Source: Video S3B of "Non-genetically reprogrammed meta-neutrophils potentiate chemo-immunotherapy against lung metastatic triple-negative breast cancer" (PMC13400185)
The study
The authors treat neutrophils with interferon gamma ("ultra-NEs"), load them with Abraxane (albumin-bound paclitaxel nanoparticles) to make "meta-NEs", and test them in mice.

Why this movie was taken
It belongs to a set comparing infused cells in local veins in situ with and without tumour-conditioned medium from 4T1 breast cancer cells, injected under the abdominal skin to simulate a tumour environment. This file is probably the condition without that medium, in a healthy female BALB/c mouse given meta-NEs intravenously. Veins were imaged about 2 h after cell injection in the anaesthetised mouse (two-photon in the text, confocal in the methods). DiD (described as red) labels the neutrophils; FITC (green) labels Abraxane. The frames show one view, a grey image with a magenta overlay along the vein; the paper does not explain the magenta. Frame interval is not stated; the printed time and scale labels are not readable.

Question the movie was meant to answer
How many labelled cells appear in the vein, and how do they move?

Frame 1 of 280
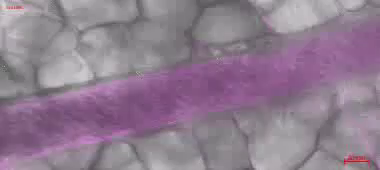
A vein runs through what is probably subcutaneous fat: the large, closely packed polygonal cells on both sides look like adipocytes, pressed together with thin seams of matrix, and perhaps capillaries, between them. The vein drains this tissue, carrying red cells, plasma and a few leukocytes past a thin endothelium. From other work, inflamed venular endothelium displays selectins that slow neutrophils into rolling, then chemokines and ICAM-1 that let their integrins arrest them before they crawl out. Resting endothelium offers little of this, so most neutrophils should be swept past.

The experiment asks whether infused meta-NEs, DiD-labelled neutrophils carrying FITC-labelled Abraxane, pass through or linger about 2 h after injection. If this is the condition without tumour-conditioned medium, it shows their baseline behaviour.

At this moment the vein is open and filled, with no cell-sized DiD or FITC body that I can identify in the lumen or on the wall. The unexplained overlay fills the vessel, darker in the core and brighter along the margins, probably because packed red cells absorb light centrally while plasma or wall lies at the edge. Faint streaks in the lumen suggest moving blood, but one frame cannot establish flow. The overlay itself cannot be counted as neutrophils.

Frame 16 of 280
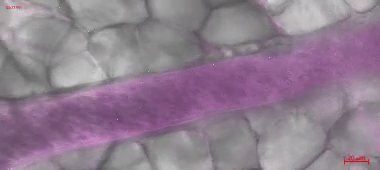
The vein is carrying infused neutrophils past this site in the bloodstream, at least two of them already with probable FITC-Abraxane signal, and the wall holds none of them. Small DiD spots and a thin sliver cross the lumen first. Then a body about 12 by 6 µm, with strong overlapping DiD and FITC signal, appears about 15 µm from one wall. A few frames later a large DiD-only body lies nearer one wall while a smaller one passes near the other, farther along the vein. In the next frame a body about 13 by 10 µm carries FITC-like specks inside a DiD rim, as expected if DiD marks mainly membrane and the nanoparticles sit inside the cell. Each body is seen in a single frame, which argues against firm arrest and slow rolling. Flow direction and speed remain open.

The large body spans about 16–19 µm, wide for a mouse neutrophil. Scanning a moving cell may have stretched it, since the sliver and the blood streaks slant similarly, but a doublet is possible. Smaller spots could be cells clipped by the focal plane or DiD-bearing fragments. Bright DiD bleeding into the FITC channel could mimic cargo, yet the large, strongly DiD-labelled body shows no FITC, which makes bleed-through alone less likely. The lack of retention fits endothelium displaying few adhesion molecules, which the movie does not measure.

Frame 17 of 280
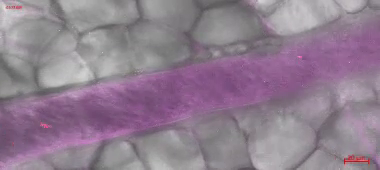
The bloodstream carries at least two more DiD-positive objects into view, both inside the lumen and neither visible one frame earlier. The larger, about 9 µm long and a plausible size for a neutrophil, lies well inside the column of blood. Its outline breaks into a comb of offset strips, while nearby adipocyte edges stay much smoother, so the cell probably moved appreciably between scan lines, faster than the tissue around it. That supports the earlier idea that scanning distorts passing cells. The smaller spot, far along the vein, could be a clipped cell or a DiD-bearing fragment. Neither shows distinct FITC signal.

The vein and its adipocytes also shift together by roughly 9 µm, probably from breathing or another body movement. Rolling or arrest must therefore be judged against the wall: an attached cell would ride along with it. These sudden appearances fit free transit, but one frame cannot rule out brief wall contact or give flow direction.

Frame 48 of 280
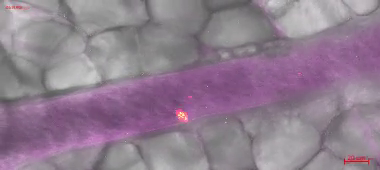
The blood brings neutrophils past at a steady trickle, about thirteen cell-sized bodies in this interval, and most show DiD and probable FITC-Abraxane signal together. The FITC-like signal ranges from specks to nearly the whole body, and some cells show none, so loading or retention probably varies, though very bright DiD bleeding into the FITC channel could mimic part of it. The current cell, about 12 by 8 µm, lies within a few micrometres of the wall, with bright specks inside a DiD rim, as expected for internalised cargo.

Two likely matches show how fast the cells travel. A DiD-only body about 9 µm from one wall reappears one frame later at the same distance from that wall, about 160 µm farther along. A loaded body 7–10 µm from the opposite wall likewise advances about 150 µm. Both move toward the far end of the vein, so that is probably the direction of flow. Label and position match, but separate cells cannot be excluded.

No body stays in place from one frame to the next, including those beside the wall, so arrest and slow rolling are not seen. The current cell may be margined or briefly touching endothelium; only its persistence relative to the wall would show adhesion. Small DiD-only spots may be clipped or poorly loaded cells, or fragments.

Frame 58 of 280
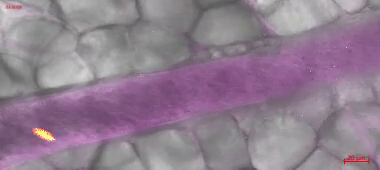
The vein keeps clearing its labelled neutrophils, even those that come close to endothelium. The body near the wall in the last note is gone one frame later, and another close to the opposite wall also disappears within one frame, although the adipocytes move only about 6–7 µm. That weakens the idea of margination leading to adhesion: any wall contact was too brief to resolve, and slow rolling should have left these cells in view. Two narrower bodies with FITC-like signal then pass in mid-stream in successive frames, along with small spots, and they do not stay either.

The current body is probably a neutrophil with strong overlapping DiD and FITC-Abraxane signal, about 20 µm long but only 6–8 µm wide, lying roughly 10 µm clear of the nearest visible wall. Its comb-like edges, and a slant shared with earlier bodies and the blood streaks, favour scan stretching in a common flow over true elongation. The slant crosses the vein's axis and always leans the same way, so the cells share one flow direction. FITC-like signal varies from a speck to nearly the whole body, suggesting uneven drug loading, though focus and bleed-through could contribute.

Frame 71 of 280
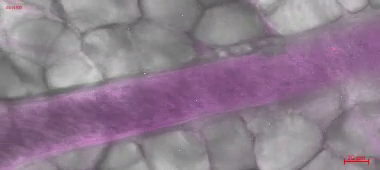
The vein carries little labelled material through this stretch, and no clear cell is held at the wall. The bright, elongated cell from the last note is gone one frame later with the tissue nearly still, so it was travelling with the blood. Only small bodies follow at first, about 3–6 µm across, the brightest with overlapping DiD and probable FITC-Abraxane signal. One comes within several micrometres of the opposite wall and is gone at the next look. The lumen then shows no clear labelled body for seven frames, until two small DiD spots pass, one mid-stream and the next about 9 µm from the wall. Now only faint DiD specks remain farther along, perhaps clipped or out-of-focus cells, or fragments.

The blood streaks keep rearranging while the wall stays intact, so the empty spell probably reflects few labelled cells in the blood rather than stalled flow. In other work, neutrophils given intravenously leave the circulation for marginated pools in lung, liver, spleen and marrow (PMC5820408), which could explain this scarcity. The vein and adipocytes have moved together again by about 5 µm, probably body movement.

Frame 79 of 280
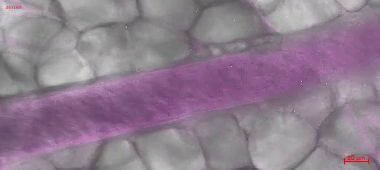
The vein sends a small burst of labelled neutrophils past this site and then clears it. After several frames with no obvious cells, two cell-sized bodies appear together, then two in the next frame. Only small DiD spots follow, and the lumen is nearly clear now. The four bodies may be one pair: in both frames a DiD body with FITC signal lies ahead of a DiD-only one. That would imply about 105–110 µm of travel per frame toward the far end of the vein, the same direction as the earlier likely matches, but the DiD-only body would have had to cross from mid-lumen to within about 4 µm of the opposite wall, so separate cells are equally possible.

One cell carries overlapping FITC while its neighbour, solidly DiD-labelled, shows none. This makes simple bleed-through less likely and uneven Abraxane loading or retention more likely, though focus and DiD brightness still matter. Two cells arriving together may be chance. Even the near-wall body is not retained, which again fits non-adhesive endothelium.

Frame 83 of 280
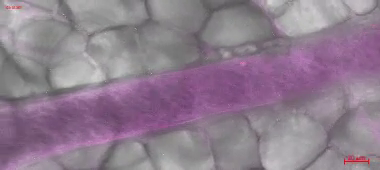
The vein continues to carry labelled neutrophils along without visibly capturing the strongly loaded ones. A body with intense DiD and probable FITC-Abraxane overlap, about 17 by 7 µm, almost touches the wall, yet is gone one frame later with the tissue still. This again argues against firm arrest or slow rolling. Its slant matches earlier scan-stretched cells. Smaller DiD-only spots come and go, including the current one about 4 µm from the same wall. They could be clipped or poorly loaded cells, or fragments.

Two objects complicate simple transit. DiD signal appears at nearly the same mid-lumen place in two successive frames, then vanishes, perhaps two passing objects or a brief hold on the vein's roof or floor. A faint speck by the far wall persists throughout and largely follows the roughly 9 µm tissue shift. It may be an attached fragment, a defocused cell or something outside the vessel, but it is too small and faint to count as an arrested neutrophil.

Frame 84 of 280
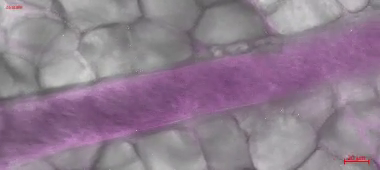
The vein has let go of its last obvious labelled body and now shows only blood. The small DiD-only spot about 4 µm from the wall is gone, and it is also missing where an attached cell would be after the vein and adipocytes shifted together by about 8 µm. A change of focus during that movement could have hidden it, but simple transit is likelier, whether it was a clipped neutrophil or a fragment. It adds one more near-wall pass without visible retention, as expected if resting endothelium displays few selectins or integrin ligands.

Fine streaks in the lumen have rearranged, consistent with continuing flow, though the streaks alone do not show its direction. Against the opposite wall, a faint DiD-like patch appears to ride with the tissue, so it probably belongs to the wall or something beside it. It has no cell outline and does not establish arrest.

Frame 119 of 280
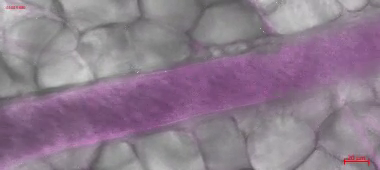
The vein carries a long run of neutrophils, about a dozen cell-sized bodies, and most show probable FITC-Abraxane signal. Early on, two strongly loaded bodies travel about 45 µm apart on the same side of the lumen. Later come a compact one close to the wall, its FITC-like specks inside a DiD rim, a DiD-only body about 15 by 12 µm, the largest in this run, and more loaded cells near either wall. The current view shows no clear labelled cell.

Several bodies probably reappear one frame later at the same distance from the same wall: a DiD-only one about 240 µm farther along, and a loaded one about 175 µm. All these likely matches run toward the far end of the vein, which supports that flow direction. Cells beside the wall are carried as readily as those in the stream, as expected without adhesion.

Two observations keep brief holding possible. After the DiD-only body passes about 8 µm from one wall, a faint DiD trace stays at that place for three or four frames; it may be tethered membrane, a defocused cell or an encoding residue. A loaded body also lies within 5 µm of where another lay one frame earlier, well off the side walls, then is gone; such coincidences are about as common as chance predicts. No whole cell arrests, and low adhesion of resting endothelium remains an inference.

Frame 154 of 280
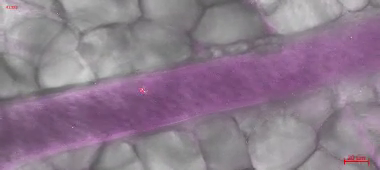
The vein alternates between short runs of neutrophils and a quiet spell while blood keeps moving. Early in the interval two FITC-rich bodies share the lumen, followed by a broad loaded one within a few micrometres of one wall and two comb-edged DiD-only ones. After one more loaded body the lumen stays clear for eleven frames, yet its streaks keep rearranging between steady walls, which fits few labelled cells rather than stalled flow.

About ten labelled bodies, several small enough to be clipped cells, then pass in as many frames. A comb-edged DiD body about 14 by 11 µm seems to reappear one frame later, roughly 165 µm farther along at the same depth across the vein, again toward the far end. A compact FITC-rich body passes 7 µm from one wall, and a FITC-speckled one 12 µm from the other. In the current view only a faint, broken-up DiD body about 6 µm across is left, about 12 µm from a wall, perhaps partly out of focus or a fragment.

The tissue barely shifts between most of these views, so motion of the wall does not explain the losses. The cells show no arrest on the side walls; brief contact with the roof or floor remains possible.

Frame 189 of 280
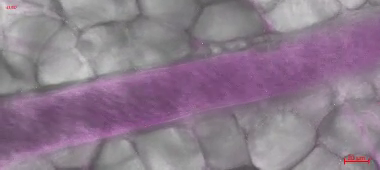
The vein carries labelled neutrophils through most of this interval, about eleven cell-sized bodies after an initial six-frame quiet spell, and then clears. A FITC-rich body about 9 µm from one wall probably reappears one frame later at the same distance from that wall, about 250 µm farther along. A DiD-only body 8–10 µm from the opposite wall likewise advances about 185 µm. Both moves are toward the far end of the vein, and such speed so near endothelium leaves little room for rolling. Another strongly loaded body comes within 9 µm of that opposite wall and is gone in the next frame. Later two loaded bodies share the lumen about 170 µm apart, and a DiD-only one passes just before the current empty view.

Cells turn up both beside the wall and in the stream, as expected for passive carriage by blood. Red cells passing a leukocyte can push it outward without any adhesion (PMC4208634). Strong DiD-only bodies beside FITC-rich ones again suggest uneven Abraxane loading or retention rather than simple bleed-through. No body persists from frame to frame, so lasting arrest is not seen, but a tether shorter than one frame could be missed.

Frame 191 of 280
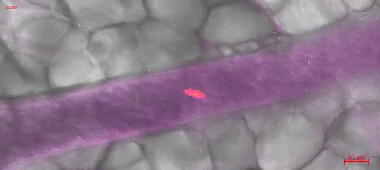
The vein brings another labelled neutrophil through in the central stream, well away from either side wall. The lumen shows no clear labelled cell for two frames. Then a body with strong DiD and at most a few FITC-like specks appears almost midway across, roughly 15–20 µm from either side wall. The specks may mark a modest Abraxane load, though bleed-through remains possible.

If this cell stayed in focus, it must have come from beyond the view, about 145 µm or more in one frame. Entry from above or below the focal plane would relax that bound. Such speed fits free carriage in the fastest part of the blood, and agrees with the 150–250 µm per frame of the likely matches.

The body measures about 19 by 6 µm and slants across the vein's axis, as before, so scan stretching is likelier than true elongation. The tissue moves about 9 µm together, too little to explain the arrival.

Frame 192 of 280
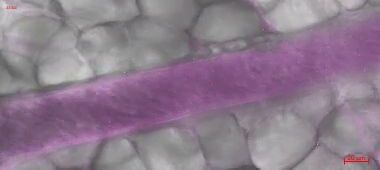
The vein clears the neutrophil from the last note within one frame, as expected for a cell carried by blood rather than held by endothelium. The DiD body with FITC-like specks is absent, both where it lay and where it would be had it ridden with the tissue, which moves about 9 µm as a unit. If it stayed in focus, it must have travelled roughly 150 µm or more to leave the view, similar to the minimum implied by its arrival. Dropping out of the focal plane is possible, but the vein walls and adipocyte seams stay comparably clear, so a large focus change is unlikely.

A cell midway between the side walls could still have touched the vein's roof or floor, and its loss now argues against lasting attachment there too. Blood streaks have rearranged again, and no labelled cell replaces it, consistent with continuing flow and sparse arrivals.

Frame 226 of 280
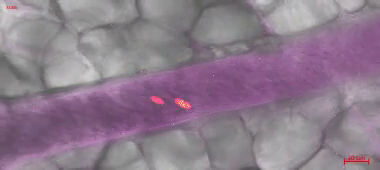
The vein delivers more labelled neutrophils in two runs separated by a quiet spell, and the current two travel close together in the stream. The first run includes an elongated DiD body with a few FITC-like specks, a loaded mid-stream one, and a FITC-rich one about 9 µm from one wall. A rounder body of about 10 by 8 µm lies 6–7 µm from the opposite wall in two successive frames, about 170 µm apart. If this is one cell, as its size and position suggest, it was moving with the blood toward the far end despite lying beside endothelium, so its round shape does not mean rolling. Twelve frames without a clear body follow, and then a short series of small DiD bodies and spots.

The current neighbours, about 20 µm apart, share the slant expected from scan stretching in a common flow. One, near mid-lumen, is solidly DiD-labelled without visible FITC; the other, clear of the wall by several micrometres, contains bright FITC-like specks. Their side-by-side contrast strengthens the case for uneven Abraxane loading or retention over simple bleed-through, although depth and DiD brightness may differ.

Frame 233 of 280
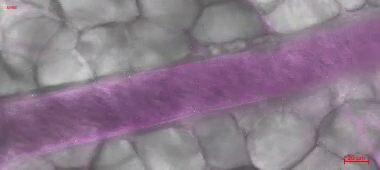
The vein sweeps away both neutrophils from the last note within one frame, then returns to mostly unlabelled blood. The solidly DiD-labelled cell and its FITC-speckled neighbour vanish together while the tissue barely moves. If they stayed in focus, they must have travelled at least about 130–150 µm to leave the view. That pace fits carriage by blood, even for the neighbour only about 7 µm from the wall, and its probable Abraxane load does not visibly delay it.

After an empty view, a DiD-only spot about 4 µm across appears within several micrometres of the opposite wall. It is gone two frames later, and no labelled body remains even where an attached one would ride with the tissue. Its size suits a clipped cell or a fragment, and a brief tether remains possible. The current lumen has no clear labelled cell, but its streaks have rearranged, so sparse arrivals are likelier than stopped flow. Weak endothelial adhesion is still an inference.

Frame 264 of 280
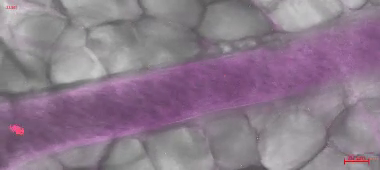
The vein carries a busy run of neutrophils, about fourteen cell-sized bodies with very different apparent drug loads, and none of the obvious ones stays. They include large DiD-only bodies, one with FITC-like specks inside a DiD rim well inside the lumen, and several with FITC signal through nearly their whole visible length. One such FITC-rich body in mid-stream probably reappears a frame later about 140 µm toward the far end. Two loaded cells then pass together about 60 µm apart near one wall, gone by the next frame. The current body, about 12 by 7 µm, is DiD-only and roughly midway between the side walls. It lies in the same stretch of vein where FITC-rich ones passed, which again favours uneven Abraxane loading or retention over simple bleed-through.

A DiD-only body passes about 5 µm from one wall, and a faint DiD-like patch then stays at that place relative to the wall for about ten frames. It could be a tethered fragment, a defocused cell or residue from video encoding; it has no cell outline. Stable arrest of whole cells remains unsupported, though contact shorter than one frame could be missed.

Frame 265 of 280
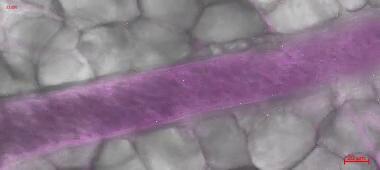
The vein loses the DiD-only body within one frame, most simply because the blood carries it on. The adipocytes and vein shift together by about 8 µm, which would have left most of an attached cell still in view, yet nothing labelled lies there. Arrest on the vein's roof or floor is therefore unlikely, though a small focus change during the shift could have hidden it.

This loss is harder to turn into a speed. The body lay close to the end of the view from which the likely matches seem to enter. Moving as they do, it would have had to cross nearly the whole view, about 280 µm, in one frame, so it was either faster than most or left the focal plane. In the opposite direction it needed only about 10 µm, but none of the matched cells move that way. Its mid-lumen position favours free transit.

No clear labelled cell replaces it, while the blood streaks rearrange between intact walls, so flow probably continues with sparse arrivals. Low adhesion of resting endothelium remains an inference.

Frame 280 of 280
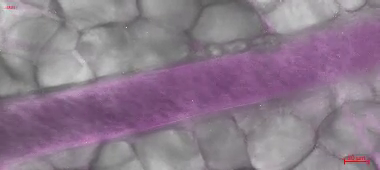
The vein ends the movie as it began, open and filled with mostly unlabelled blood, after carrying a little more labelled material past. Following a nine-frame quiet spell, a DiD body about 8 by 4 µm appears beside one wall. About 14 µm back along that wall, a smaller DiD spot some 4 µm from it keeps its place for three frames, brightening and then fading, before it is lost. It behaves like a brief tether or a fragment drifting through focus, too small to call a whole neutrophil. Next comes a compact body about 12 by 8 µm, solidly DiD-labelled without visible FITC and nearly 20 µm or more from either side wall. It is gone one frame later, as expected for a cell in the stream.

Across the movie, labelled neutrophils arrive singly or in pairs and no clear whole cell is seen to stay. Their likely matches all advance toward the far end of the vein. That fits resting endothelium with few selectins or integrin ligands, but this movie measures neither and shows only one condition. Some DiD-positive cells lack visible FITC, so their Abraxane load or retention probably varies.

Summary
A vein draining probable subcutaneous fat carries infused neutrophils in its blood, and its endothelium decides whether they stay. In other tissues, inflamed endothelium slows neutrophils with selectins and stops them through integrin ligands; resting endothelium mostly lets them pass. Here the frame interval is unknown, so times are frame numbers.

The vein stays open throughout, and its rearranging blood streaks suggest continuing flow. Neutrophils with probable FITC-Abraxane signal appear by frame 10. Labelled cells then come singly or two at a time for the whole movie, with gaps of up to about 17 frames between cell-sized bodies (58 to 75, 203 to 218). Bodies near the wall and in mid-stream disappear, nearly all within one frame, while the tissue moves 10 µm or less. The vein ends without a clear labelled cell. This is most simply free carriage past weakly adhesive endothelium, though adhesion molecules were not measured.

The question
The movie largely answers it for this vein. Labelled cells are sparse: I find 83 sightings of cell-sized bodies, in 73 of 280 frames and never more than two at once. About 60–80 cells passed, because some were probably seen twice. They move fast and in one direction. Cells in successive frames that match in distance from the wall advance mostly 140–250 µm per frame toward the far end of the vein: 15 of the 19 closest matches advance 90–260 µm that way and none does so the other way, where chance predicts about two each. The view is too short to show faster cells. All the bodies also slant the same way, as scanning one common flow would produce. No whole cell arrests: only 2 of 93 bodies have another within about 8 µm in the next frame, as often as chance predicts. In two other movies of the set, probably those with tumour-conditioned medium, more than 90% do, about 7 and 11 rounded bodies share each frame, and several stay beside the wall. That contrast fits medium-driven adhesion, but the conditions are inferred from file order, and the veins, flow and possibly frame intervals differ. Absolute speed remains unknown.

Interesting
1. Neutrophils differ in apparent drug load. About half of the cell-sized bodies show clear FITC and about a third show none, sometimes side by side (226), suggesting uneven uptake, drug loss or detached FITC. I am moderately sure; depth and bleed-through matter. Flow cytometry before infusion and on recovered blood, with single-dye controls and paclitaxel measurement, would test it.

2. Neutrophils seem to arrive in bursts, but counts in blocks of 5 to 20 frames vary no more than random arrivals would. Independent cells well mixed in the blood are the simplest explanation; occasional loose pairs (90, 226, 263) remain possible. Confidence is moderate. Longer recordings with a known frame interval, and doublet checks in blood, would test it.

3. Faint DiD traces linger beside the wall for three to ten frames after bodies pass (87–91, 250–261), and a small spot holds for three frames (274–276). They could be tethered membrane, brief rolling, defocused cells or encoding residue. Confidence is low. Uncompressed data and z-stacks with endothelial, Ly6G and macrophage markers would separate these.

